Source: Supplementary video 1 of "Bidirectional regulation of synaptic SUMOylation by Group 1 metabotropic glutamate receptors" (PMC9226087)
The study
SUMOylation attaches small SUMO proteins to other proteins; SENP1 is an enzyme that removes them. The authors use cultured rat hippocampal neurons, drugs and live imaging to ask how mGlu1 and mGlu5 receptors affect where SENP1 is in dendrites and their spines.

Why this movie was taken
It is the basic test of the agonist DHPG (50 µM), which activates both receptors. The neuron (18-21 days in vitro) expresses GFP-tagged human SENP1 from a Sindbis virus; grey level shows GFP-SENP1, brighter meaning more signal. One panel, a single optical slice of a secondary dendrite on a spinning disk microscope at 37 °C, with TTX to keep activity basal. The sequence covers control solution, DHPG, then washout; the treatment is printed under the clock (h:min:s), which runs from 0 to 1 h 10 min. The video legend gives 0.033 Hz (about 30 s per image), played at 16 frames/s. No scale bar is visible in the two frames seen.

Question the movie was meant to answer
Does GFP-SENP1 signal in the dendritic shaft and spines change during DHPG and after washout, and if so when and where?

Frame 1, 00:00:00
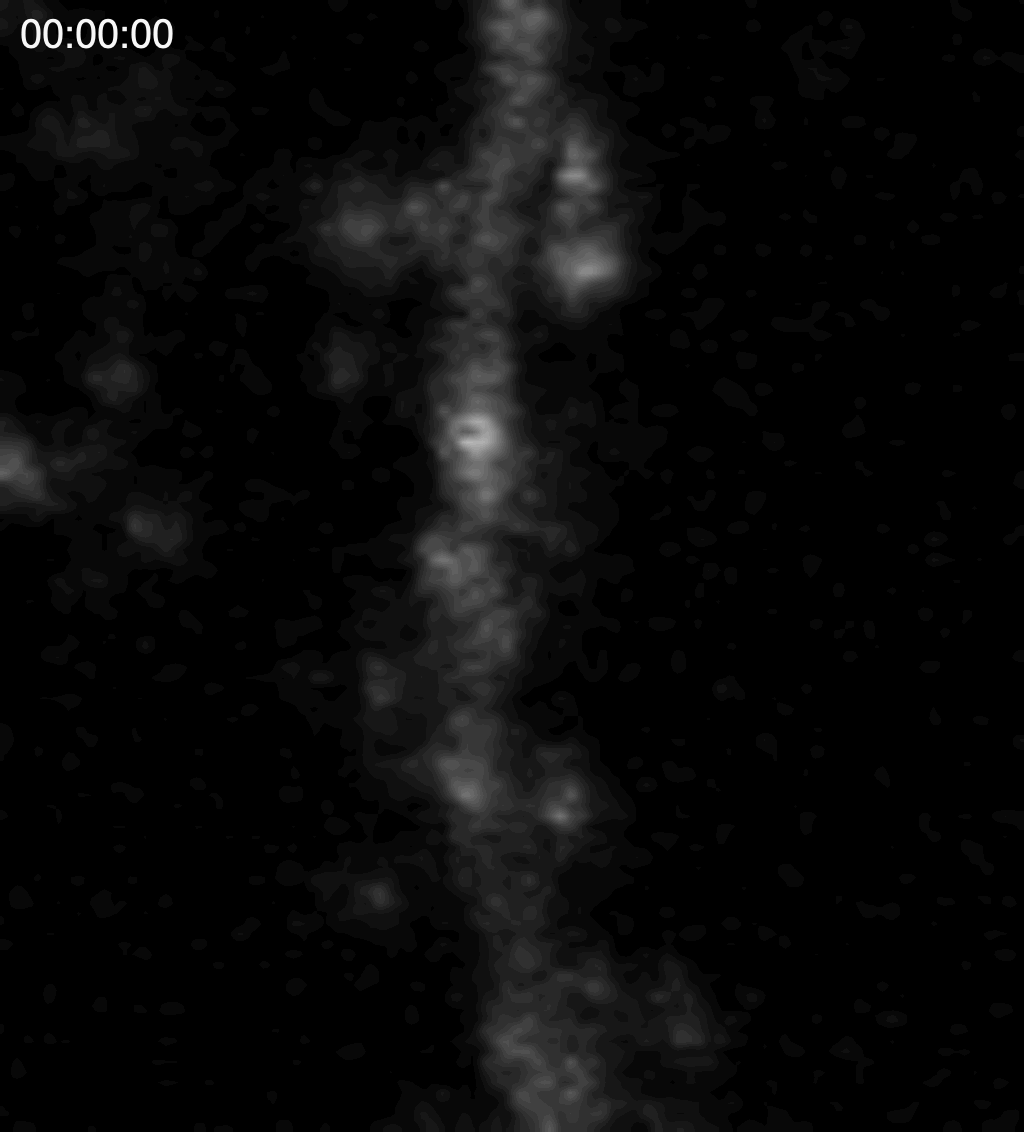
This secondary dendrite of a mature hippocampal neuron carries excitatory synapses on its spines, small heads joined to the shaft by narrow necks that slow exchange of proteins. SENP1 strips SUMO from target proteins, so the amount of enzyme in a spine helps set how long synaptic proteins stay SUMOylated. mGlu1 and mGlu5 typically sit around the edge of the postsynaptic density and signal through Gq and phospholipase C to calcium release and protein kinase C. DHPG will activate both, testing whether that signalling shifts SENP1 between shaft and spine or changes how long it is held there. TTX blocks action potentials, limiting network firing as a cause.

The neuron is presumably at rest here, with no drug label yet shown. GFP-SENP1 already occupies both compartments: it fills the shaft unevenly, with one intense spot that could be a local cluster or a spine seen end-on, and it marks several flanking swellings that are probably spine heads. One of these outshines most of the adjacent shaft, while others are faint, so basal SENP1 content seems to differ between spines, though a single optical slice also dims heads lying out of focus. One frame cannot tell mobile enzyme from bound enzyme.

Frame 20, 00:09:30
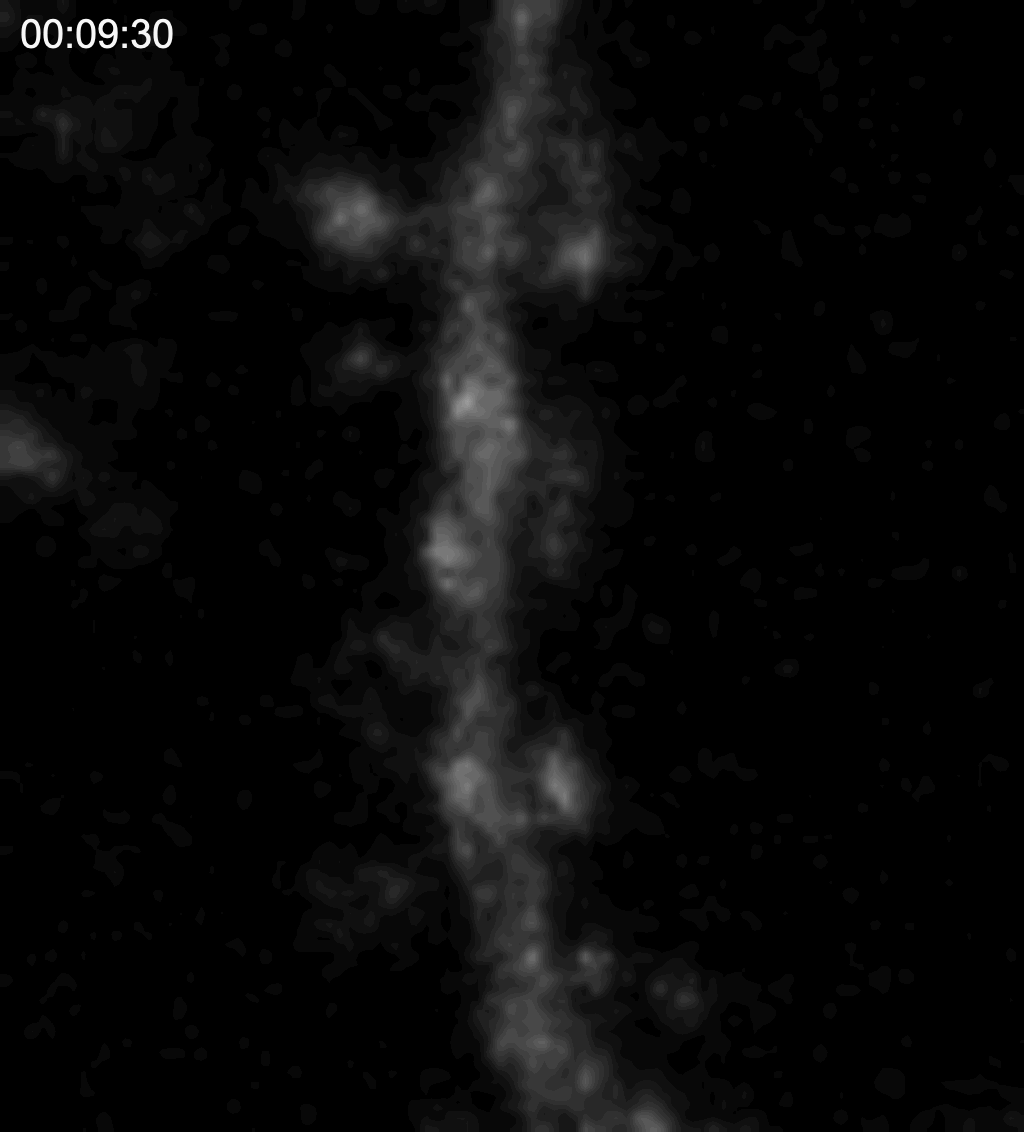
Without a drug label yet, the neuron is presumably still in control solution, and several of its spines are already gaining SENP1 signal while others lose it. The large upper left head becomes brighter and more compact from about 5 min, ending roughly a third above its starting level. The lower right spine also climbs, by about a quarter after 3 min. Across the shaft from the upper left head, the small upper member of the initially bright pair dims and stays dimmer, while the lower member dips and rebounds more than once. The shaft stays filled, so there is no clear overall transfer of enzyme between compartments.

The intense shaft spot loses its sharp peak mostly within the first one to two minutes and is a broader patch by 5 to 6 min, which argues against a fixed, stable cluster. Its SENP1 may have dispersed, or a spine seen end-on may have left the optical slice. Spine heads in culture also move through actin turnover, and small focus drift could add to these changes. Both the spine-to-spine variation and this early upward trend are the baseline that any DHPG effect must exceed.

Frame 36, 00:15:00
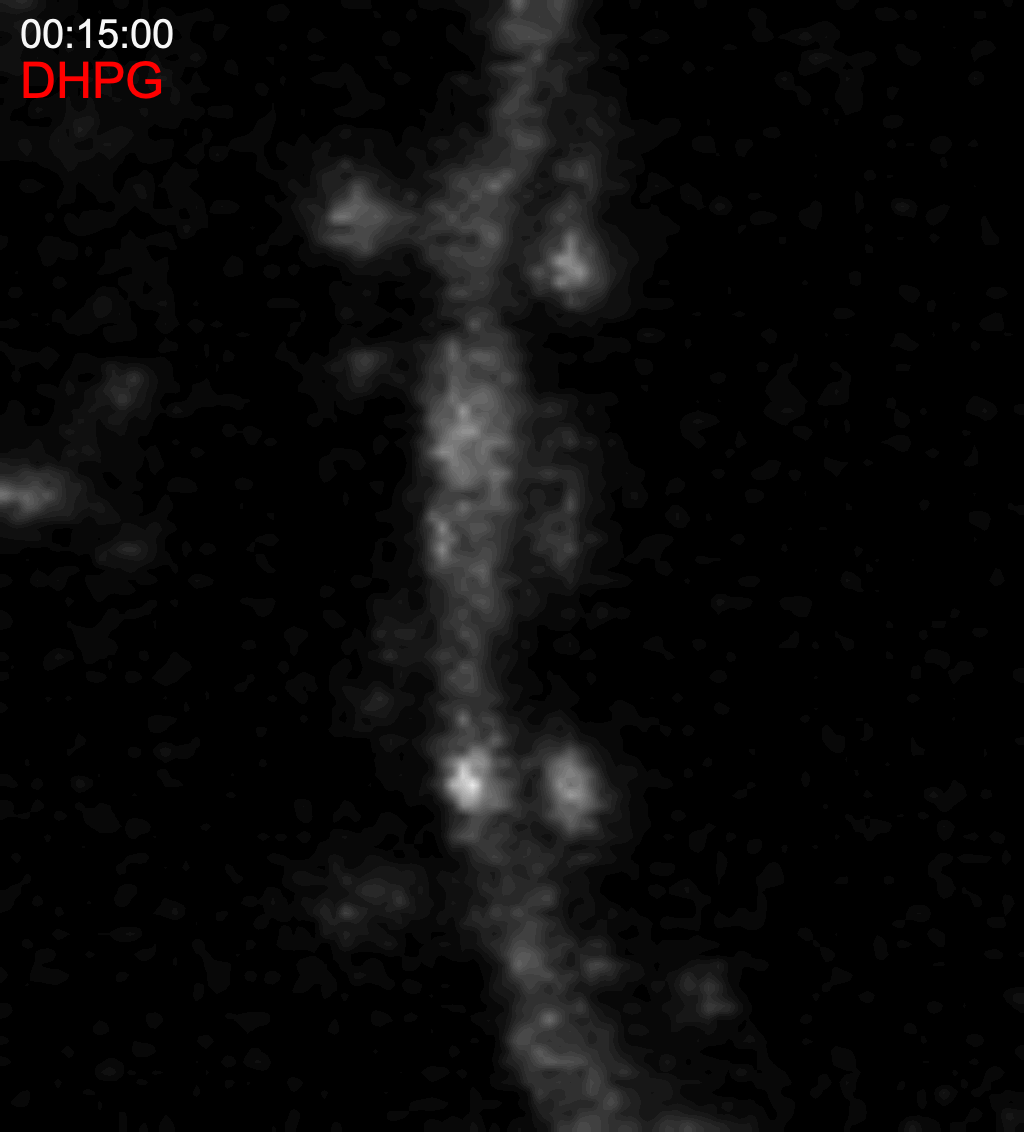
DHPG is now on the neuron, labelled from 10:00, and over the next five minutes a few sites hold more SENP1 without a dendrite-wide shift. The clearest is a compact spot on the shaft edge opposite the lower right spine: it sharpens from about 11:40 and by 14:00 to 15:00 is roughly 60% above its control level. It may be a short spine seen end-on or a shaft cluster. The upper right head brightens and rounds up from about 12:20, the lower right spine continues the rise it began in control solution, and a patch of mid-shaft brightens at about 14:00. The upper left head dims between about 12:20 and 14:00 and has recovered by 15:00.

The shaft does not visibly empty, so the gains are local. In earlier work on cultured neurons, mGlu5 activation slowed SENP1's exit from spines, so that it accumulated there over time [PMC7693135], and the SUMO-conjugating enzyme Ubc9 is thought to be trapped by binding substrates phosphorylated by protein kinase C [PMC8218484]. Similar binding could act here. However, some spines were already gaining signal before DHPG, so a continuing baseline trend, spine movement or focus remains a plausible alternative.

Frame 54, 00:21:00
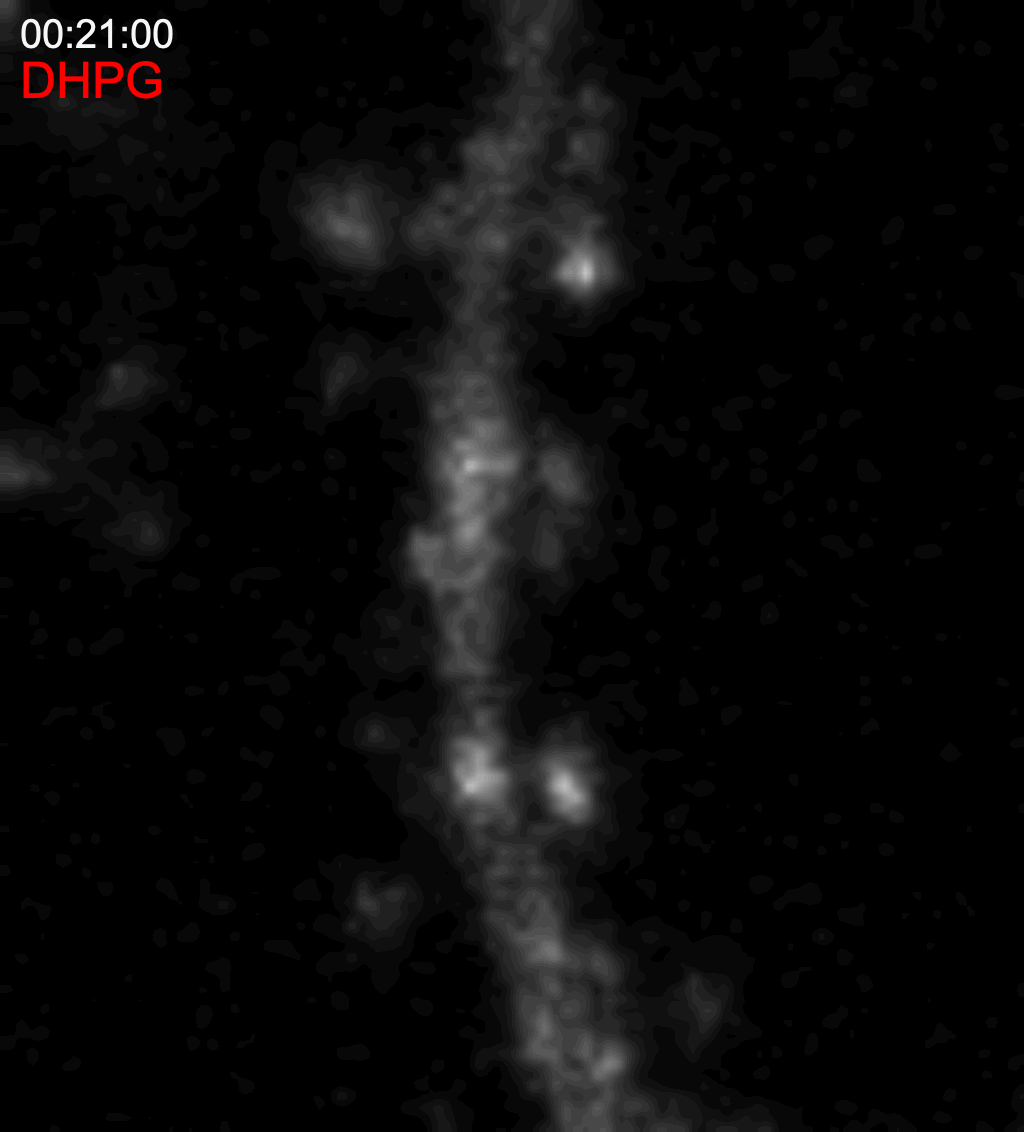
Eleven minutes into DHPG, the neuron keeps SENP1 concentrated at the same few sites rather than building it up across all its spines. The compact spot on the shaft edge stays more than half again as bright as in control solution for most of the interval, and the lower right spine also stays bright, so enzyme there is either held by binding partners or replaced as fast as it leaves. That persistence fits slower exit under mGlu1/5 signalling but does not prove it, since the lower right spine had begun to brighten before the drug.

The upper right head dims from about 18 to 20 min and is bright and compact again at 21, so its final brightness is not yet a sustained gain. The upper left head stays near its late-control level, though its neck to the shaft shows at 19 to 20 min. A small bulge persists on the left edge of the mid-shaft from about 16 min, probably a stubby spine or local pool. The shaft remains filled, so any recruitment is still small and spine-specific.

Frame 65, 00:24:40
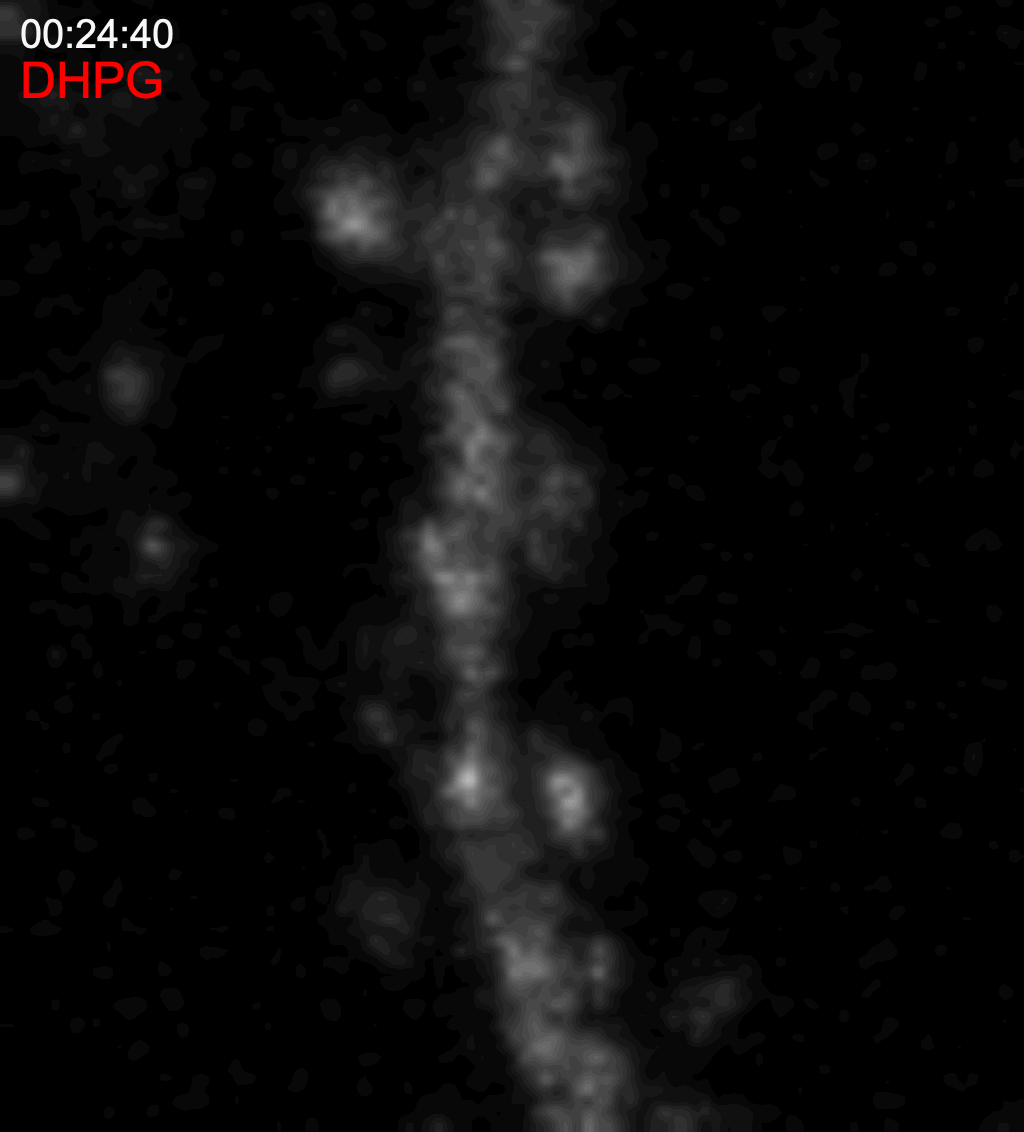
Nearly 15 minutes into DHPG, SENP1 is still being redistributed spine by spine, and the gains do not move together. The upper left head, unchanged through most of the drug so far, stays diffuse until about 24:00, then is clearly brighter and more compact at 24:20 and 24:40. The small head above the upper right spine is stronger from about 22:20 to 23:40, dips at 24:00 and partly returns, while the upper right spine itself, bright at 22 to 23 min, softens from 24:00. These short swings could reflect heads moving through the optical slice.

The stubby bulge on the left of the mid-shaft is more persuasive: it brightens from about 22:20 and stays distinct to 24:00, before blending with the adjacent shaft. The lower right spine remains strong. The shaft-edge spot opposite drops by about a fifth after 21:40 and does not regain its earlier level, so its pool is less steady than it seemed, although it remains above control. Slower SENP1 exit under mGlu1/5 signalling remains possible, with binding probably differing between spines.

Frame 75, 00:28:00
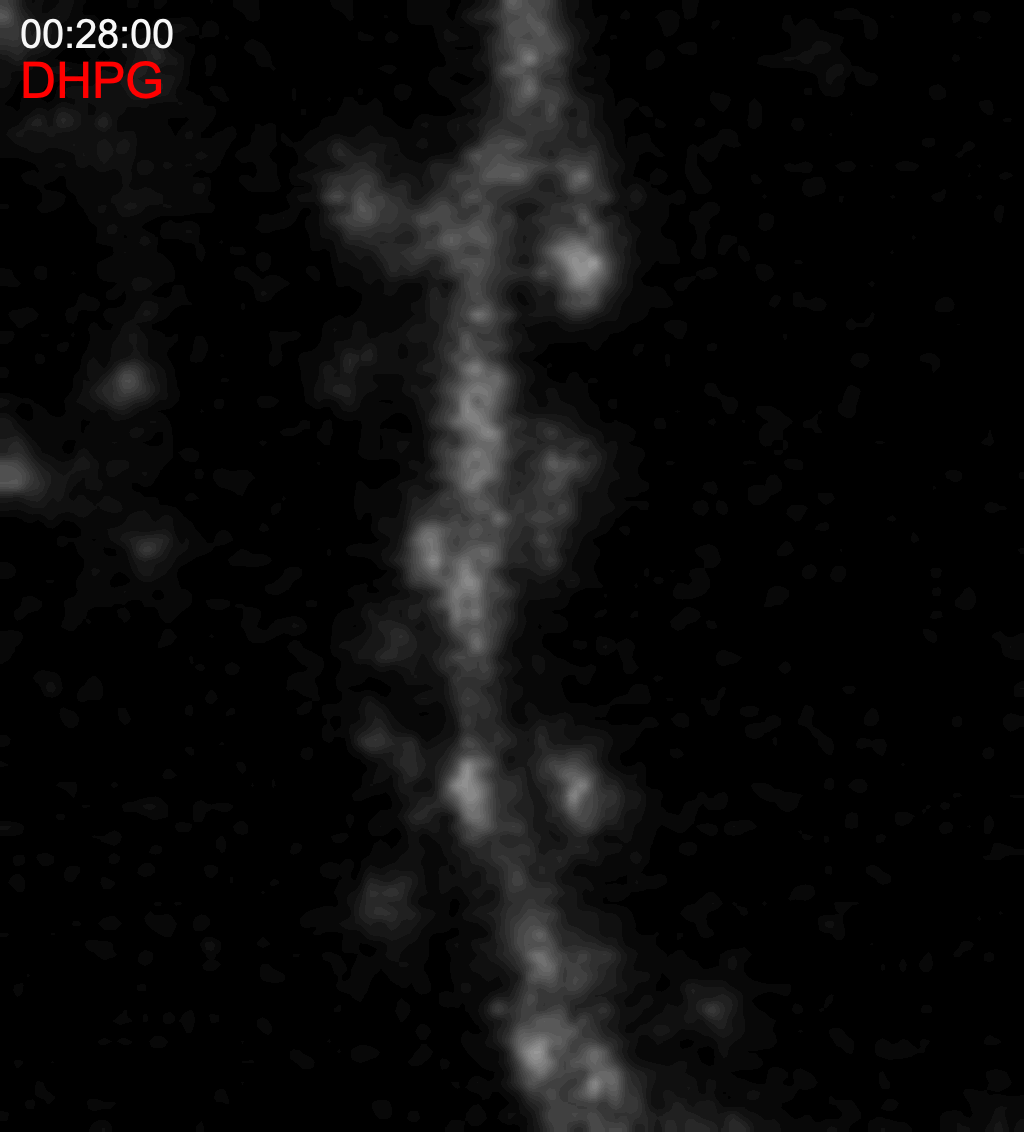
Eighteen minutes into DHPG, the spines still gain and lose SENP1 individually, and only some hold it. The upper left head's gain was not a brief flicker: the head stays bright to about 26:40, then weakens from 27:00 and is diffuse by 28:00, while its neck remains joined to a filled shaft. Freely diffusing protein usually crosses a spine neck within seconds, so a fade over a minute or more would suit gradual release from binding sites. However, the small head below it also nearly disappears at 28:00, so both may be leaving the optical slice.

The upper right spine goes the other way, brightening from about 25:40 and remaining compact to 28:00, around 40% above its control level and the steadier gain here. The stubby mid-shaft bulge and the shaft-edge spot also persist, while the lower right spine softens late. Retention under mGlu1/5 signalling probably varies between spines; the still-filled shaft shows no bulk transfer.

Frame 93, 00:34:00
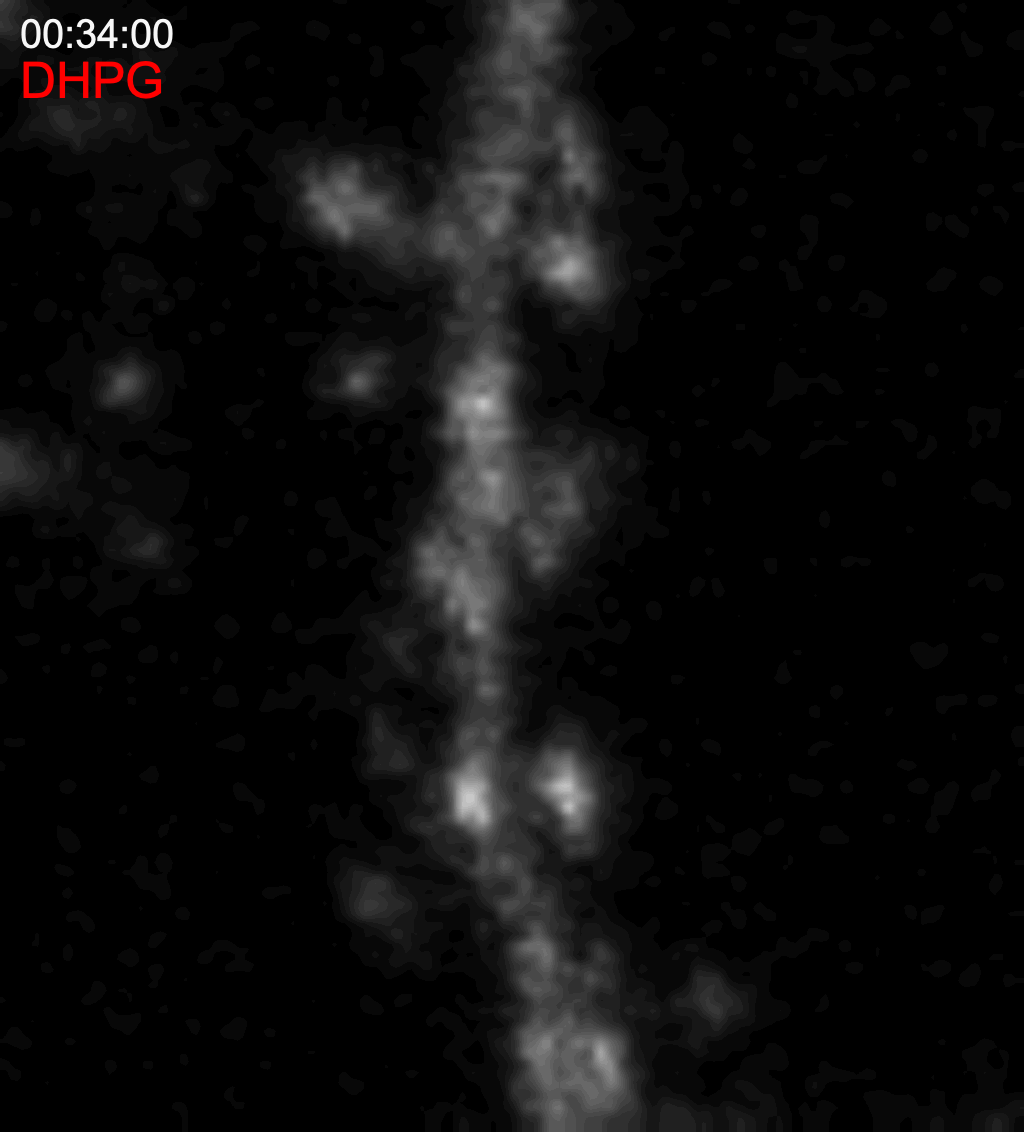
About 24 minutes into DHPG, the dendrite keeps SENP1 enriched at three sites while other spines fluctuate, so the response looks like local accumulation rather than a uniform rise. The upper right spine stays bright and compact throughout, extending its hold past eight minutes, and is now well above its level both at the start of the movie and through the control period, so this is a gain rather than a recovery. The shaft-edge spot also persists, and the lower right spine strengthens from about 31:40, most clearly at 33 to 34 min.

The upper left head recovers by 30:00, dims at 31:00 and is intermediate afterward. This quick reversal weakens the earlier suggestion that its fade meant gradual release from binding sites; spine movement or focus now seems at least as likely. The small head below it stays faint until about 33:20 and then stands out at 33:40 to 34:00, while the mid-shaft bulge dims at 32:40 and looks blended with the shaft at the end. The shaft remains filled and not visibly dimmer, so mGlu1/5 signalling could be prolonging SENP1 binding at some spines without draining the dendritic pool.

